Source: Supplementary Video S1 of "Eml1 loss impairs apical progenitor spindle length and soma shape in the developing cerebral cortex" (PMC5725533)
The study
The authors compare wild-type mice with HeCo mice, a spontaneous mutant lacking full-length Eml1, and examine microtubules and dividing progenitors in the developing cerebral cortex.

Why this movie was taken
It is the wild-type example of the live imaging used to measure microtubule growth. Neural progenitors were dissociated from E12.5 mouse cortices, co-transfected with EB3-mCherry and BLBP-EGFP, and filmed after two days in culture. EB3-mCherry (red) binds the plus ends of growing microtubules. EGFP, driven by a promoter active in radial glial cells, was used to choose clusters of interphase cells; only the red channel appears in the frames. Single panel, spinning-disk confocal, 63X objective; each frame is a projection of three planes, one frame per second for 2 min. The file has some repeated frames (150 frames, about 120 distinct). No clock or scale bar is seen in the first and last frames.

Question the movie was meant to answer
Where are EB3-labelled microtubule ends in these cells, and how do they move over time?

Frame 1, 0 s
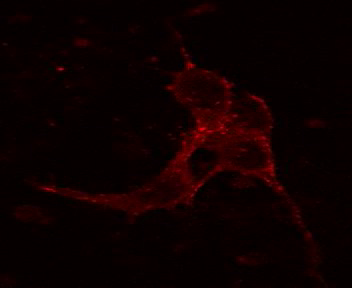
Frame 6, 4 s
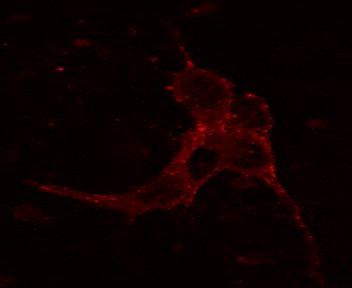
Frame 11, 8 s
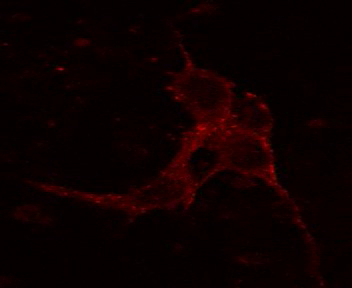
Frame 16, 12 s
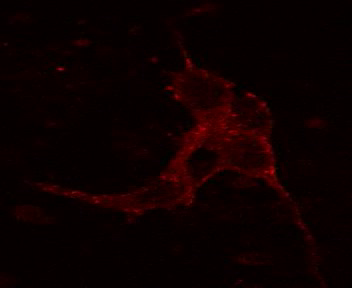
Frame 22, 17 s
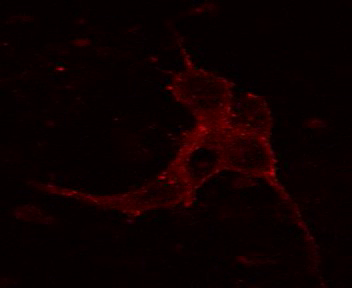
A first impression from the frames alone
Growing ends of several touching progenitors share one divergence region at their mutual contact. Seen: EB3 ends that could be followed lead away from the place where the cells meet, into the neck, down the arm and along the right-hand border, and a bright focus stays there throughout. Known: neural progenitors keep centrosomes at the apical surface, and cultured progenitors can form rosettes with centrosomes facing a shared centre. Inference: these dissociated cells may have re-formed a small rosette-like polarity, with organising sites gathered at the contact. The background does not mention this. One cell whose branches pass under the others, or simple overlap of thick cytoplasm, could look similar.

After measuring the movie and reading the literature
Microtubules of touching progenitors grow away from contact
In one filmed clump of cultured mouse brain progenitor cells, 133 of 140 tracked microtubule tips grew away from a small zone where the cells touch, as if the cells had turned their microtubule-organising ends toward one another, although no organising centre was stained.

First, what could not be tested: no centrosome, junction or lumen is labelled, EGFP is available only as one still, and there is one cluster, with no single-cell or mutant movie. Everything below concerns that cluster.

Neural progenitors in the cortex keep the centrosome at the apical tip, where neighbours are joined, and microtubules grow from it. Do dissociated progenitors show something similar where they touch?

The observation holds. The file has only 60 distinct pictures, so I tracked on those. Of 140 directed comets in cells, 133 grow away from a fitted point at (204,132), beside the bright focus at (203,128). Time-shuffling leaves 22-43 tracks against 148, drift is small, and each half of the movie returns nearly the same point. Growth reverses direction within about 5-10 pixels of the contact along paths into the left, upper and right-hand cells. The focus is the brightest spot of the contact region in 60 of 60 pictures.

The key test is cell by cell. Between soma and contact, 12/14, 23/24, 20/20 and 4/4 comets run away from the contact. Sliding the assumed source from soma to contact improves the fit in every region, so an ordinary organiser beside the nucleus does not explain it in the three well-sampled bodies. Fig. 1a shows distinguishable EGFP bodies, the left reaching the contact by an arm and the upper tapering to it.

Some measurements limit the claim. Seven comets run inward, mostly near the contact; the left cell's source may lie up to 20 pixels down its arm. The right-hand flow is weak 15-25 pixels from the focus. The upper-right lobe has seven tracks. Only one lasting focus is resolved, where one per cell would be expected.

The interpretation is thus partly supported: organising sites at or near the mutual contact are likely, but that they are several centrosomes at a re-formed apical junction is inference. Recent sisters with centrosomes beside their bridge, one cell owning the paths, or anchored minus ends remain possible.

The paper uses this recording for speed and pauses, and neither Fig. 1 nor Supplementary Fig. S1 marks direction or source. Its second movie crops the same cluster; five legible hand tracks agree. Comets leaving the centrosome in neuroepithelial end-feet (PMC5653239) and centrosomes at the centre of human progenitor rosettes (PMC7593581) are known. What remains new is the minimal case in a few primary mouse cells, a modest lead testable with centrin and N-cadherin or ZO-1 staining.

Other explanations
1. Recently divided daughters with centrosomes still beside the intercellular bridge, about 15%. For: one tight focus. Against: at least three well-spread bodies with processes; the authors call the cells interphase. Lineage untested.
2. One cell's centrosome supplies all paths, or cells share cytoplasm, about 12%. For: a single focus and a single fitted source. Against: distinguishable EGFP bodies and outward flow through three of them. Not excluded, because EGFP was not available frame by frame.
3. Non-centrosomal minus ends held at the contact, about 10%. Not distinguishable here.
4. Overlapping thick cytoplasm or an aggregate. Could explain the brightness of the focus, not the direction reversal. About 3% for the divergence.
5. Drift, compression or tracking artefact. Rejected: shuffled controls 22-43 against 148 tracks, small drift, both halves agree, S2 hand tracks agree.
6. A cluster of soma-centred or juxtanuclear arrays that only looks outward. Rejected for upper, left and lower-right bodies: soma-centred arrays explain 62% of directions (cosine 0.21) against 96% (0.80) over the 136 tracks assigned to cells, and the fit rises toward the contact. Weak for the lobe (n = 7).

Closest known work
Nearest, PMC5653239 (opened, passages): EB3-GFP comets radiate from the centrosome in chick neuroepithelial apical end-feet; wheel-like microtubules also in mouse. Same: plus ends leave an organiser near cell contacts in neural progenitors. Differs: intact tissue, centrosome marked.

PMC7593581 (opened, passages): rosettes within 6 h from re-plated human neural progenitor colonies, gamma-tubulin and cilia at the central apical pole. Same: organisers face a shared centre in culture. Differs: large human colonies, no comet directions.

PMC4754753 (opened, passages): EB3 used to show microtubule orientation in zebrafish neuroepithelium. Differs: tissue, no clusters.

PMC3651093 (opened with search words, no match): rosette polarity and Notch, known to me here from its abstract.

PMC2930853 (not opened, abstract only): fly germline stem-cell centrosomes orient to an E-cadherin contact. Different cell type.

Left as new: live comet directions from a small cluster of dissociated primary mouse progenitors.

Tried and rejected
Free source fits per region: lower right (199,129) and arm (199,141) agree with the contact; the left soma alone gives (184,165), the mouth of its arm; outer processes and the upper-right lobe are unconstrained; the upper cell's best point is (205,117) with a wide bootstrap; the lower strand's free fit lies at (241,129), widely scattered. Fixing the source to the soma-contact axis resolved most of this, but that restricts the possible answers.
Lower-border split near (230,167): read as streams splaying at the edge; a minor second source is not excluded.
Flow in the right-hand path is weak and not significant 15-25 px from the focus, so a second organiser near (222,130) for the right-hand cell is possible.
Absolute speeds not used: frame interval uncertain, tracker gated at 4 px, figure crop and movie aspect differ. Pixel aspect 1.22 did not change the result.

